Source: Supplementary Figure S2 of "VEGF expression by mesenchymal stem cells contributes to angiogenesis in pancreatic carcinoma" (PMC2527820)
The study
The authors ask whether human bone marrow mesenchymal stem cells (MSC) reach pancreatic tumours and what role they have in the tumour's blood vessels, using cell culture and nude mice carrying orthotopic xenografts of the human pancreatic cancer line MIA-PaCa-2.

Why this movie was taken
It is fluorescence intravital microscopy of the xenograft in an anaesthetised mouse, recorded soon after MSC were injected into the carotid artery (100,000 cells per injection, up to four injections about 15 min apart). The MSC carry a lentiviral eGFP marker, so they are the labelled cells; no separate vessel marker is described. Single greyscale view, 40x saline immersion objective, strobed epifluorescence. The printed clock runs from 11:26:12.83 to 11:26:32.97, about 20 s. No scale bar. The frames carry no tissue label; the tumour identification comes from the supplement number, the companion video being of cremaster muscle.

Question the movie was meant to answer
How do the injected fluorescent cells behave in the tumour microcirculation over this time?

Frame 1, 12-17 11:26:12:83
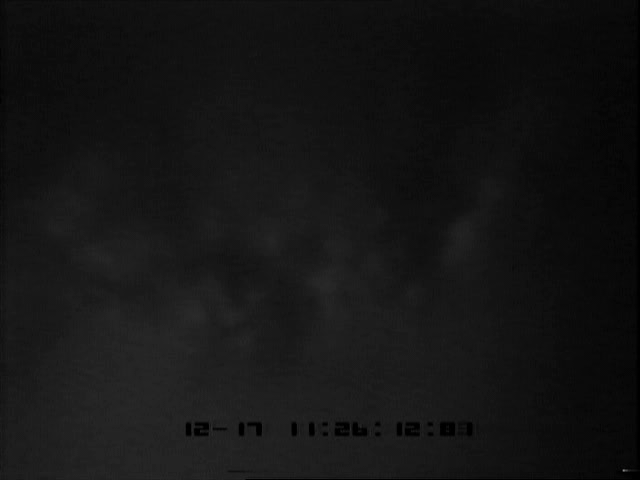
The system is the blood supply of a human pancreatic carcinoma growing in a mouse, now receiving human MSC through the arteries. Tumour vessels are typically tortuous, leaky and uneven in calibre, with flow that can be fast in one branch and stalled in the next. The carotid route probably delivers cells into the systemic arterial stream before they meet the lung capillaries, which are known to trap many MSC after venous injection. Suspended MSC are commonly 15–20 µm or more across, wider than a typical capillary, so an arriving cell could pass through a wide vessel, wedge in a narrow one, or slow and stick through endothelial adhesion molecules such as VCAM-1. The movie tests which of these happens; motion can separate passage from arrest, but not easily wedging from adhesion.

At the start, no MSC can be identified with confidence: the tissue gives only a weak, patchy glow without sharp cell outlines. An elongated, slightly brighter streak with a fainter extension could be eGFP-bearing cells lying out of focus along a vessel, but autofluorescent tissue would look similar. Unlabelled plasma and endothelium leave vessel walls and flow unseen, so a moving cell would have to reveal the vessel's course.

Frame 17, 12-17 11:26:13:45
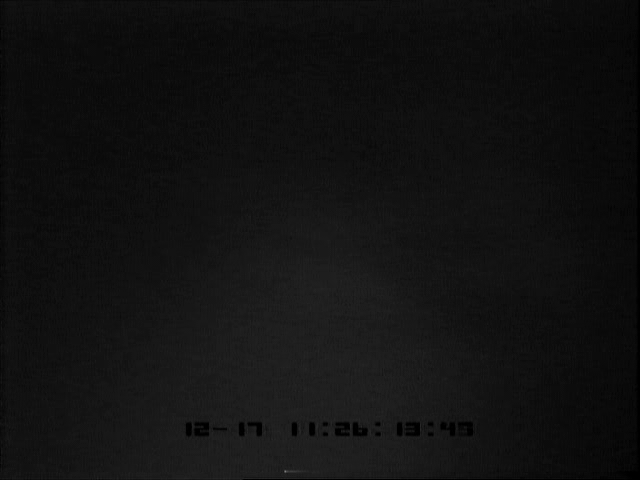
No MSC can be seen travelling through or arresting in the tumour circulation during this roughly 0.6 s. The tissue itself changes as a whole: one small spot briefly sharpens and fades without clearly travelling, and fine points appear along the line of the earlier streak. Then the entire patchy pattern blurs and disappears within about 0.2 s. Blood flow would carry cells out along separate vessel paths, so this shared loss fits the tissue leaving the focal plane much better than MSC being washed away. Breathing or another movement of the anaesthetised mouse could lift or lower the tumour, but refocusing by the operator is equally possible.

The fine points weaken the earlier idea that the streak was a blurred row of MSC. They look more like small autofluorescent tissue structures, although eGFP in fragments or parts of cells cannot be excluded. With the tissue now out of view, the absence of visible cells says nothing about whether MSC are present.

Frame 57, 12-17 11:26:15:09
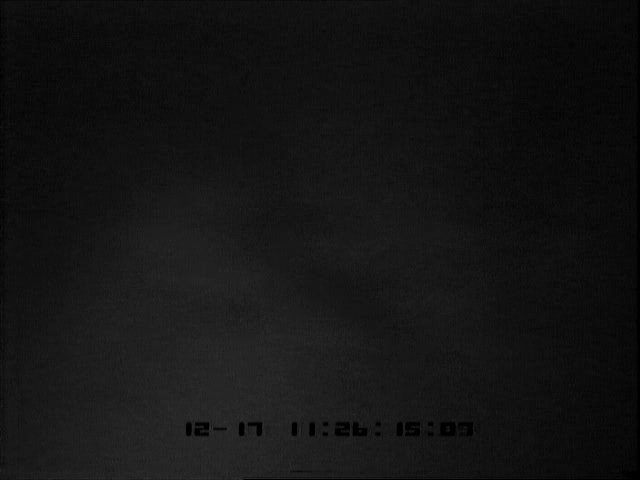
The tumour tissue swings back into focus and out again, and its blood flow now gives a first visible sign: a small dim body crosses the dark gap between the patches within about 0.15 s, near 14:39–14:51. It moves apart from the surrounding tissue at roughly 20 to 25 of its own lengths per second, so it is probably carried in a vessel. It is too faint to call an MSC; a host blood cell or a cell fragment is as likely.

Within about 0.3 s of the first loss the patchy pattern and streak had returned in nearly the same arrangement, so that loss was movement of the tissue and not cells being washed away. The blur at 15:09, about 1.6 s later, would suit slow breathing under anaesthesia, though two losses do not establish a rhythm.

While in view, the streak and spots also sway together about 5.6 times per second, a rate that fits the mouse's heartbeat. In other mouse abdominal organs both breathing, every 1–2 s, and heartbeat move the tissue [PMC3313950].

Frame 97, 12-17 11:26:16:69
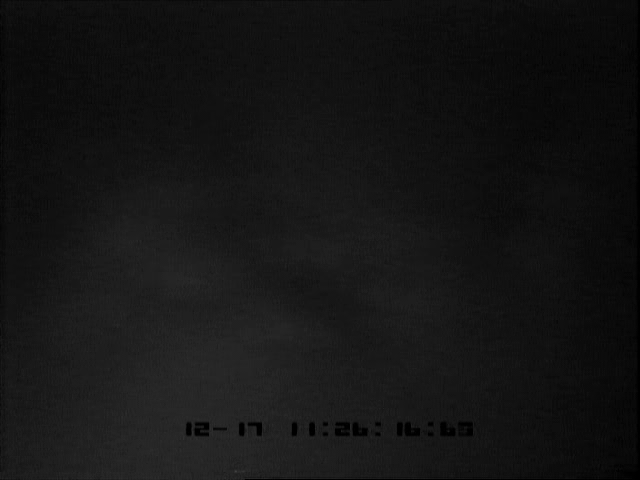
The tumour is probably being moved by the mouse's breathing, while small dim bodies keep passing through one of its vessels. Two cross the dark gap between the patches near 15:87–15:95 and 16:03–16:11, each in about 0.1 s and in the same direction as the one before. Repeated passage along one line makes a perfused vessel there likely. Neither is bright enough to be called an MSC, and nothing newly stops.

The tissue is in focus by 15:39, stays in view for about a second, then blurs again by 16:69. This third loss comes about 1.6 s after the second. A cycle near 37 per minute would suit slow breathing under deep anaesthesia, with a short excursion and a longer rest. Operator refocusing now looks unlikely as the cause.

The streak and a pair of small spots return in the same arrangement and sway together, as structures anchored in one tissue would. They have stayed in place across breaths while other bodies moved past, which fits autofluorescent tissue or already arrested MSC. Their blurred outlines cannot separate these.

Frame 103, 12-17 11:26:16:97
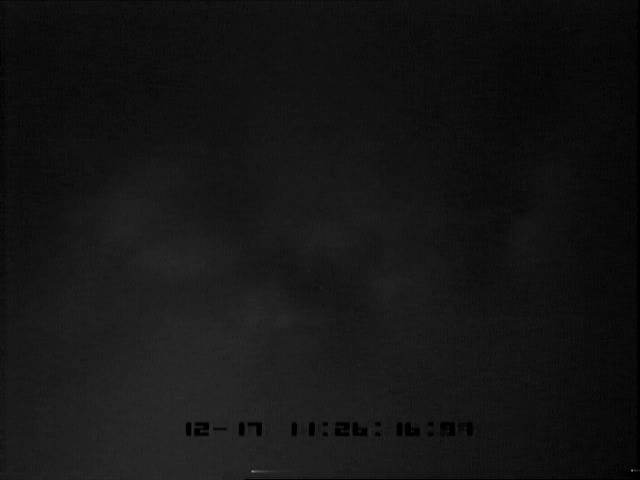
The tumour completes one breathing-like excursion and returns, and no MSC is seen entering or leaving its vessels. The tissue's diffuse glow slides sideways while blurring and nearly vanishes by about 16:77. It then comes back along much the same path, and the patches are recognisable again by 16:97. The round trip takes under 0.3 s. A quick push followed by elastic recoil is what a diaphragm stroke would do to an abdominal tumour, so the excursion includes a sideways shift as well as the lift or drop suggested earlier.

The patches return on either side of the same dark oblique band, which keeps its place among them. It may be a blood-filled vessel, since haemoglobin absorbs excitation and emitted light, but a fold or gap in the tissue would look similar. No labelled cell lies visibly within it. The returning patches are broad and soft-edged, favouring tissue autofluorescence over individual MSC, although out-of-focus cells remain possible.

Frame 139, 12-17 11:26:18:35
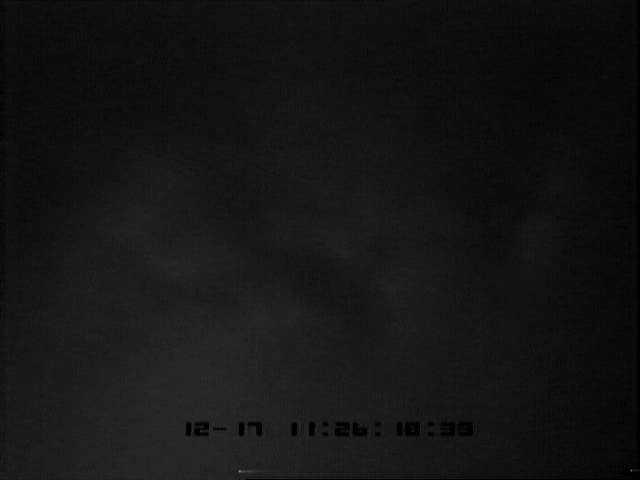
The tumour's vessels now carry several small dim bodies, although none can be called an MSC. One crosses the dark gap between the patches near 17:01–17:13, entering from the head of the gap, so at least this gap probably overlies a perfused vessel. Another follows a course beside the streak: it creeps along the middle of the streak from about 17:43 to 17:79, then moves roughly three times faster past its lower end by 18:0. A third runs down the upper streak near 17:95 and slows at almost the same place by 18:07, where it makes a sharp point on the streak. A fainter one follows a second line that converges with the first below the streak.

All move the same way, and apart from the tissue, so they reveal two small vessels joining, with the streak lying along one of them. Bodies slowing at one place suggests a bend, a narrowing or a change of depth there. They may be host leukocytes, fragments or dim MSC; their faintness leaves this open.

The tissue blurs again at 18:35, about 1.7 s after the previous loss, which strengthens the case for breathing.

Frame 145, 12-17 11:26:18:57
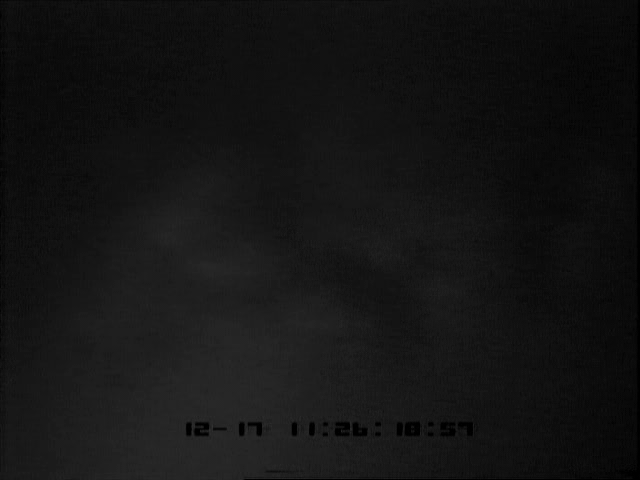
The tumour makes another probable breathing stroke and recoils, and no MSC is seen arriving, leaving or moving along a vessel. The tissue's broad glow slides the same way as in the last excursion while it blurs, nearly vanishes around 18:45–18:49, and is back with recognisable patches by 18:57. The low point comes about 1.7 s after the previous one, and the repeated direction and speed suggest the same mechanical push each time, probably from the diaphragm.

The patches reappear in their former arrangement around the dark oblique band, still displaced slightly toward the excursion side, so the recoil is probably not quite finished. Because patches and band move out and back together, the band belongs to the tissue, though this does not tell a vessel from a fold. The patches remain too soft to call MSC, and a cell passing during the roughly 0.2 s of lost focus would have gone unseen.

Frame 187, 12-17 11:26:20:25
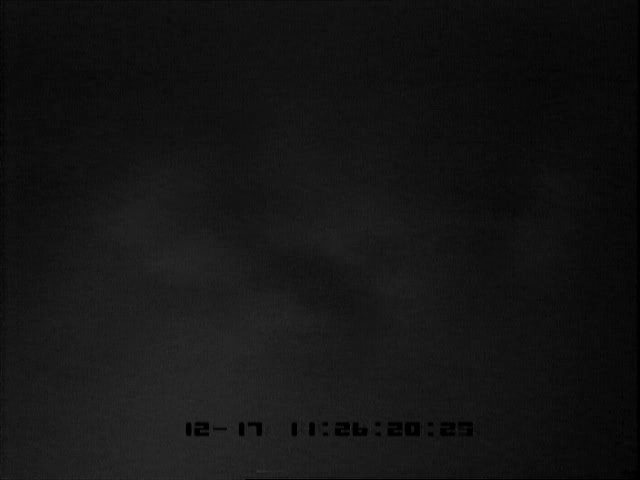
The tumour rests between probable breaths while faint bodies continue to flow through its small vessels, none bright enough to be called an MSC. One runs quickly down the line of the streak near 19:27–19:39, and another descends the converging channel near 19:55–19:67. Both go in the same direction as earlier bodies, so flow along these two paths persists across breaths. Nothing newly stops. The tissue is in focus from 18:85 through 19:97 and is blurring by 20:25 with the next stroke.

One of the paired spots behaves differently. It sharpens around 19:15 into a compact, rounded body, softens by 19:43 and is distinct again near 19:69. It keeps its place beside its neighbours while other bodies move past, so movement of the tissue through the focal plane probably explains the sharpening. Its rounded form would suit an already arrested MSC, but the signal is no brighter than one would expect from an autofluorescent host cell. Without visible vessel walls, even its being inside a vessel is unproven.

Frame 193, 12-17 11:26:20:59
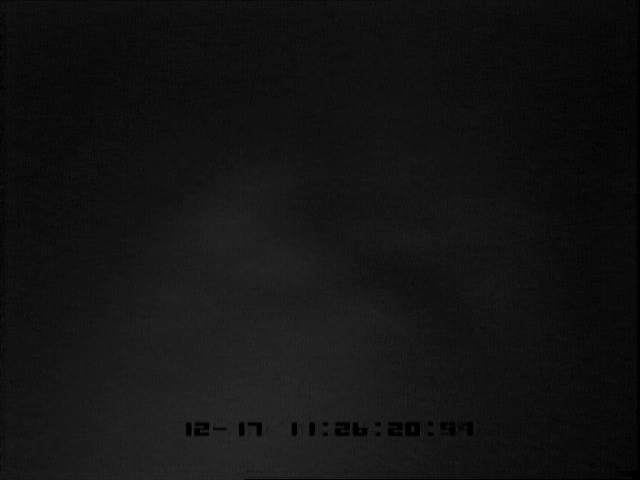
The tumour makes another probable breathing stroke and begins to recoil, and no MSC is seen arriving, leaving or travelling along a vessel. The tissue glow slides the same way as in the two earlier excursions, nearly vanishes around 20:39–20:43, and is partly back by 20:59, with the patches and dark oblique band still displaced together toward the excursion side. The recoil is therefore incomplete.

This low point comes about 1.9–2.0 s after the last, against about 1.7 s before, so the previous note was too generous in calling the stroke on time. The extra delay probably reflects a longer pause between breaths, since the stroke itself is as quick as before. Breathing under anaesthesia can vary this much, so the mechanical explanation stands.

The compact rounded body cannot be recognised in this blurred tissue. Its absence is not evidence of release into the flow; whether it stays held can be tested only once focus returns.

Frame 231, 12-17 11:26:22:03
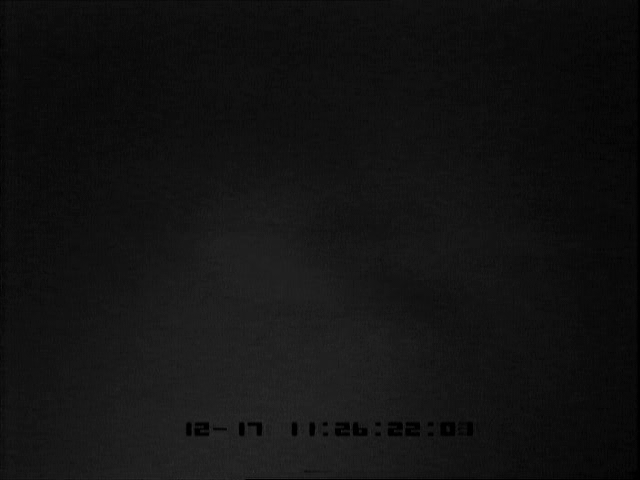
The compact rounded body passes the test set in the last note: it stays held in the tumour through the breathing stroke, while a small dim body flows past elsewhere. The dim one descends the channel that converges with the streak's, near 21:23–21:43, at nearly twice the speed of most bodies seen there. Flow in this vessel is therefore uneven, as is common in tumours. It is too faint to call an MSC.

The rounded body is back by 20:79 beside its fainter partner, is clearest around 21:29, then softens into a less even, crescent-like shape by 21:77. The streak and patches shift with it, so changing depth probably explains its outline better than the cell deforming. Staying put argues against a cell drifting past, but a wedged or adhering MSC and an autofluorescent host cell would both behave this way. It is only slightly brighter than its surroundings, so its identity remains open.

The tissue is nearly lost again at 22:03, so the earlier longer gap was probably one prolonged pause between breaths.

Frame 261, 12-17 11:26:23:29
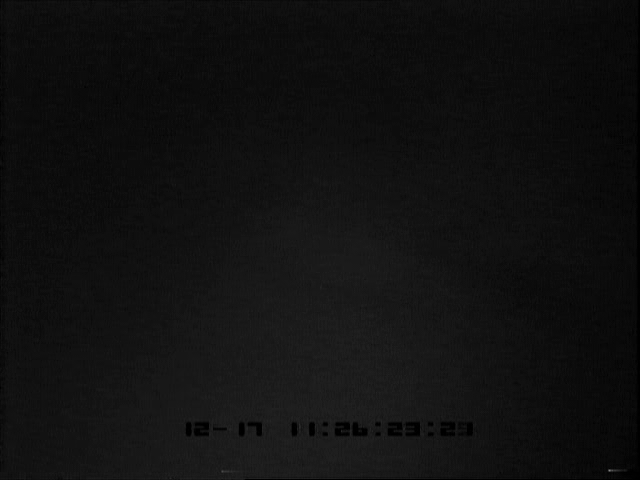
The tumour is pushed out of focus again sooner than its rhythm predicted, while its small vessels keep carrying dim bodies. Two descend the channel that converges with the streak's, one near 22:27–22:39 and one from about 22:47 to 22:95, the second in a gradual, slowing run towards the junction. Neither is bright enough to be called an MSC, and nothing newly stops.

The tissue recovers from the stroke by about 22:43. From near 22:87 it shifts slightly across its usual line of movement, is softening at 23:03 and is nearly lost at 23:29, about 1.2 s after the last low point, against 1.6–2.0 s before. The shortening falls mainly in the rest between strokes. An extra effort or body movement by the mouse, or irregular breathing, could explain it; one short cycle cannot show a trend.

The compact rounded body survives a further stroke, tightest around 22:63–22:83, and moves only with the patches and streak. This strengthens firm attachment to the tissue, but does not distinguish an arrested MSC from an autofluorescent host cell.

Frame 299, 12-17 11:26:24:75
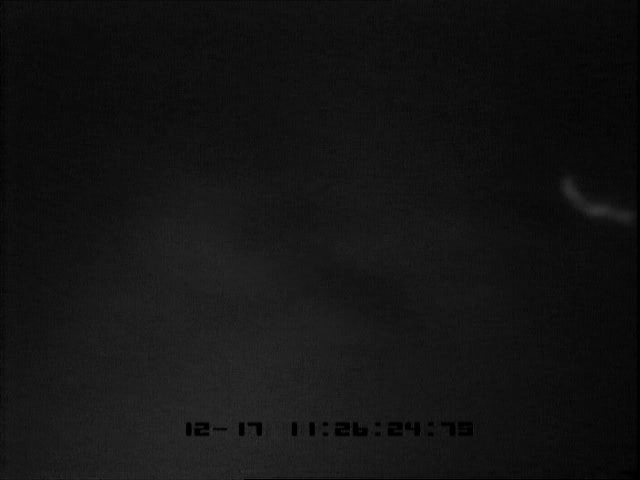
The tumour circulation now delivers what is probably its first recognisable MSC. A body far brighter than any tissue structure shows as a faint ring just beyond the upper end of the streak at about 24:07 and is clear one frame later. The tissue is in focus and nearly settled, so arrival by flow explains it better than tissue moving into focus. The ring tightens into a compact, round eGFP cell by 24:57, probably as its depth changes. After its abrupt arrival it creeps only about one cell width along the line of the streak in half a second, so it has slowed sharply; wall contact, a tight fit or slow flow could each do this. Just before it arrived, a much dimmer body descended the converging channel from about 23:39 to 23:91.

From 24:67 the next probable breath begins to displace the tissue, and by 24:71 the MSC has advanced about one and a half further widths relative to it. At 24:75 the cell is a thin, curved line on the usual excursion side. Tissue motion during the exposure explains most of that smear, but the cell may also be moving along its vessel. Its brightness makes the fainter paired spot less likely to be an MSC, though depth could dim one.

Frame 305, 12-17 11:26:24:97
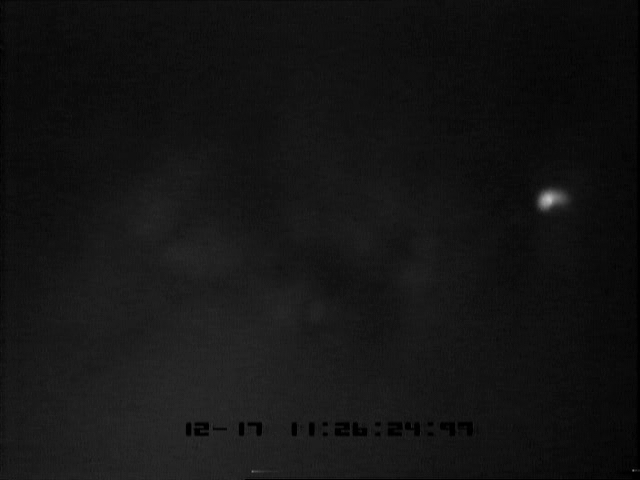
The MSC moves on through the tumour during the breathing stroke and is not held where it was. The tissue glow nearly vanishes around 24:83–24:87 and then recovers. The cell re-enters from the excursion side as a thin line, and by 24:97 it is a compact bright body with a short tail. Relative to the returning tissue it now lies beside the upper part of the streak, about four cell widths further along than before the stroke, where it had been beyond the streak's end. That is roughly 12 cell widths per second, well above its creep before the breath.

The line and tail are mostly the smear of a cell carried by moving tissue during single exposures, so they say little about its own shape. The cell is also sharper and much brighter, which fits a vessel bringing it nearer the focal plane. Compression or a pressure change from the breath may have pushed it on, or it may simply have followed flow; a single stroke cannot separate these. A second MSC arriving at that moment is much less likely, but the cell was out of sight for about 0.15 s.

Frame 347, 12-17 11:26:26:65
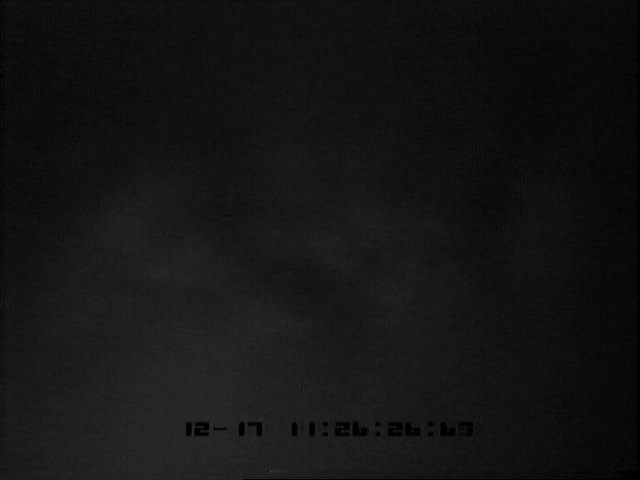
The MSC travels through the tumour along a small vessel and is lost from view below its junction, and a much dimmer body then follows the same course. From 24:97 the cell creeps beside the middle of the streak at about four cell widths per second, makes a quick step of about two widths at 25:33–25:43, then continues at about six per second past the streak's lower end. It dims and spreads by 25:87 and is gone by 26:09, while the tissue stays in focus through 26:37.

Its creep and quick step fall in the same stretch, and at similar speeds, as those of a small dim body seen beside the streak near 17:43–18:27. Slow passage is therefore probably a property of this vessel, through its flow, a bend or a narrowing, and wall contact by the MSC need not be invoked. As it leaves, its light falls and turns into a broad, broken glow, which suits a cell sinking beneath scattering tissue more than one rising above it.

The dim body enters the upper streak near 26:03 and slows beside its middle from about 26:27. The tissue blur at 26:65 is another probable breath.

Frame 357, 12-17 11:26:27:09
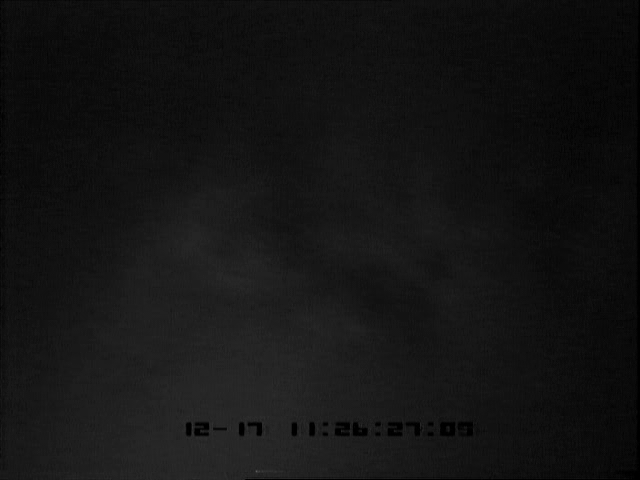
The tumour makes another probable breathing stroke and recoils, and the MSC that moved out of focus does not reappear. The tissue glow slides toward the usual excursion side, has nearly vanished by about 26:79, and starts to return near 26:95. By 27:09 the soft patches again flank the dark oblique band, still displaced to that side, so recoil is incomplete.

During the previous stroke the MSC left a bright line as the tissue carried it along, whereas no such trace appears in this one. That fits a cell that has travelled out of the imaged region or to a depth the stroke does not bring into focus. It is weak evidence against lodging close by, because the excursion is brief and may shift depth in only one direction.

This low point comes about 2.0 s after the last, so the earlier 1.2 s cycle did not begin a steady quickening, and the suggestion of irregular breathing from lightening anaesthesia gains no support.

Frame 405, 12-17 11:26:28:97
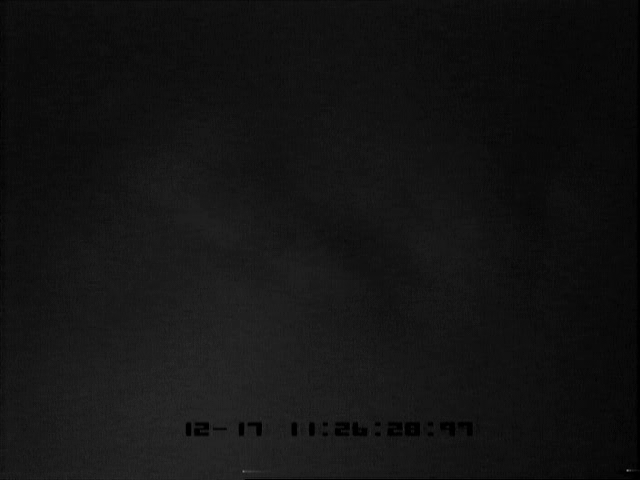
The MSC does not return, but the tumour's small vessels continue to carry dim bodies along its former path and beside it. One descends the converging channel near 27:15–27:47, speeding up as it goes. Another follows the streak from about 27:91 to 28:31, as the MSC did. A third crosses the dark gap between the patches near 28:35–28:47. None is bright enough to be called an MSC. The path is thus still perfused, and the MSC did not plug it, though it could be lodged deeper or beyond the field.

The tissue around the streak changes depth slowly between about 27:43 and 28:03 and is then at its sharpest to 28:39, so a bright cell at that level would have been seen. Refocusing or slow settling could do this.

The tumour then jumps about five to six cell widths across its usual line of movement in two abrupt steps, near 28:47–28:51 and 28:67–28:71, while staying in focus. This is not a breathing stroke; a stage adjustment or body movement would fit. The next probable breath begins only near 28:91 and is blurring the tissue at 28:97.

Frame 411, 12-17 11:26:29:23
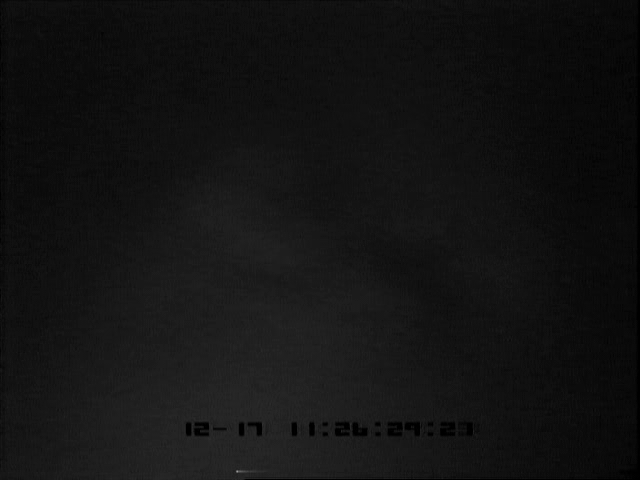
The tumour is pushed out of focus by another probable breathing stroke and begins to recoil, with no MSC seen arriving, leaving or travelling along a vessel. The tissue glow slides toward the usual excursion side and nearly vanishes by about 29:09–29:13. By 29:23 the soft patches again flank the dark oblique band, both still displaced, so the recoil is incomplete.

The low point comes about 2.3 s after the last one. This is the longest cycle so far, while the stroke itself stays quick, so the pause between breaths has probably lengthened. Slower breathing under deeper anaesthesia could explain that, though the cycles vary too much to call it a trend.

No bright line crosses the view during this second stroke since the MSC disappeared. That adds only slightly to the case that it moved on, since a cell lodged deeper could stay out of focus on every stroke.

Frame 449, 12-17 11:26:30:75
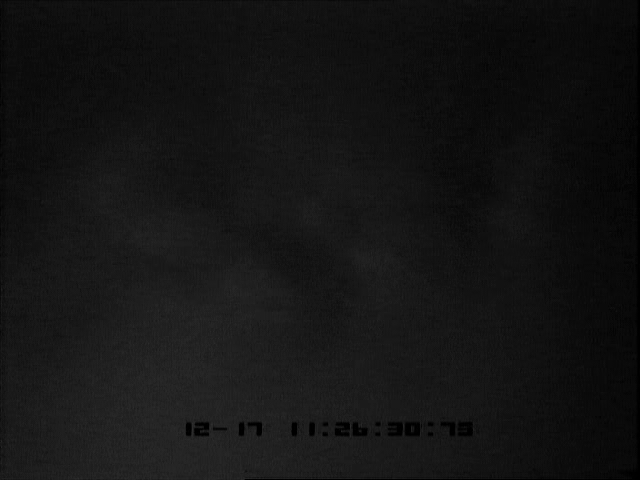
The tumour's vessels carry at least four more dim bodies, while no bright MSC comes back. One descends the converging channel near 29:55–29:67 and another reaches the junction more slowly between about 29:95 and 30:27. Two cross the dark gap between the patches, near 30:11–30:19 and 30:43–30:55, at 20 or more of their own lengths per second. All move in the same direction as before, so the central vessel flows several times faster than those beside the streak. Their faintness keeps host blood cells, fragments and dim MSC all possible.

The pair of spots remains fixed, as it has through almost every rest since about 14:8. The brighter one is rounded at 29:79–29:97, elongated at 30:23 and soft by 30:59, which suits tissue changing depth. Holding for over 15 s while flow continues nearby favours autofluorescent host cells, though an arrested, dimmer MSC is not excluded.

At 30:75 the tissue blurs with almost no sideways shift, so the probable next breath seems to change its depth first. This onset gives no support to progressively slowing breathing.

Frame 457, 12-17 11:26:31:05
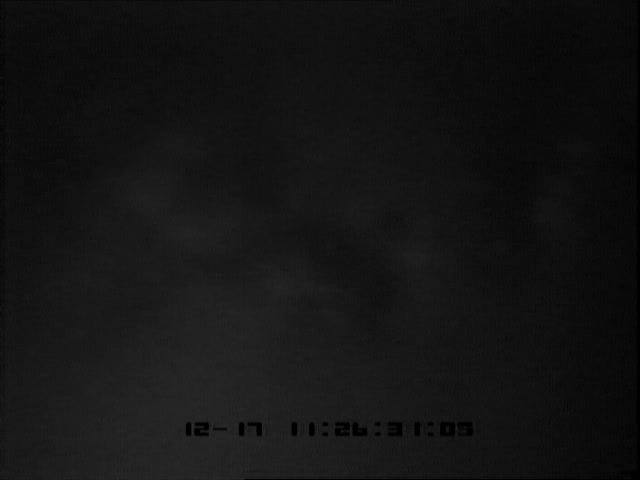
The tumour completes most of another probable breathing stroke, and no MSC is seen arriving, leaving or travelling through it. Within a few hundredths of a second of the first blurring, the tissue glow is already sliding toward the usual excursion side. It nearly vanishes by about 30:89–30:95, and by 31:05 the soft patches again flank the dark oblique band, still displaced, so the recoil is incomplete. The sideways push follows the blur so closely that my suggestion of a depth change coming first was probably too strong; both are likely parts of one diaphragm-driven movement.

This low point comes about 1.8 s after the last, so the 2.3 s cycle was probably a single long pause and not deepening anaesthesia.

No bright line crosses the view, for the third stroke since the MSC disappeared. Onward passage remains the better reading, but lodging at a depth these strokes never bring into focus is still possible.

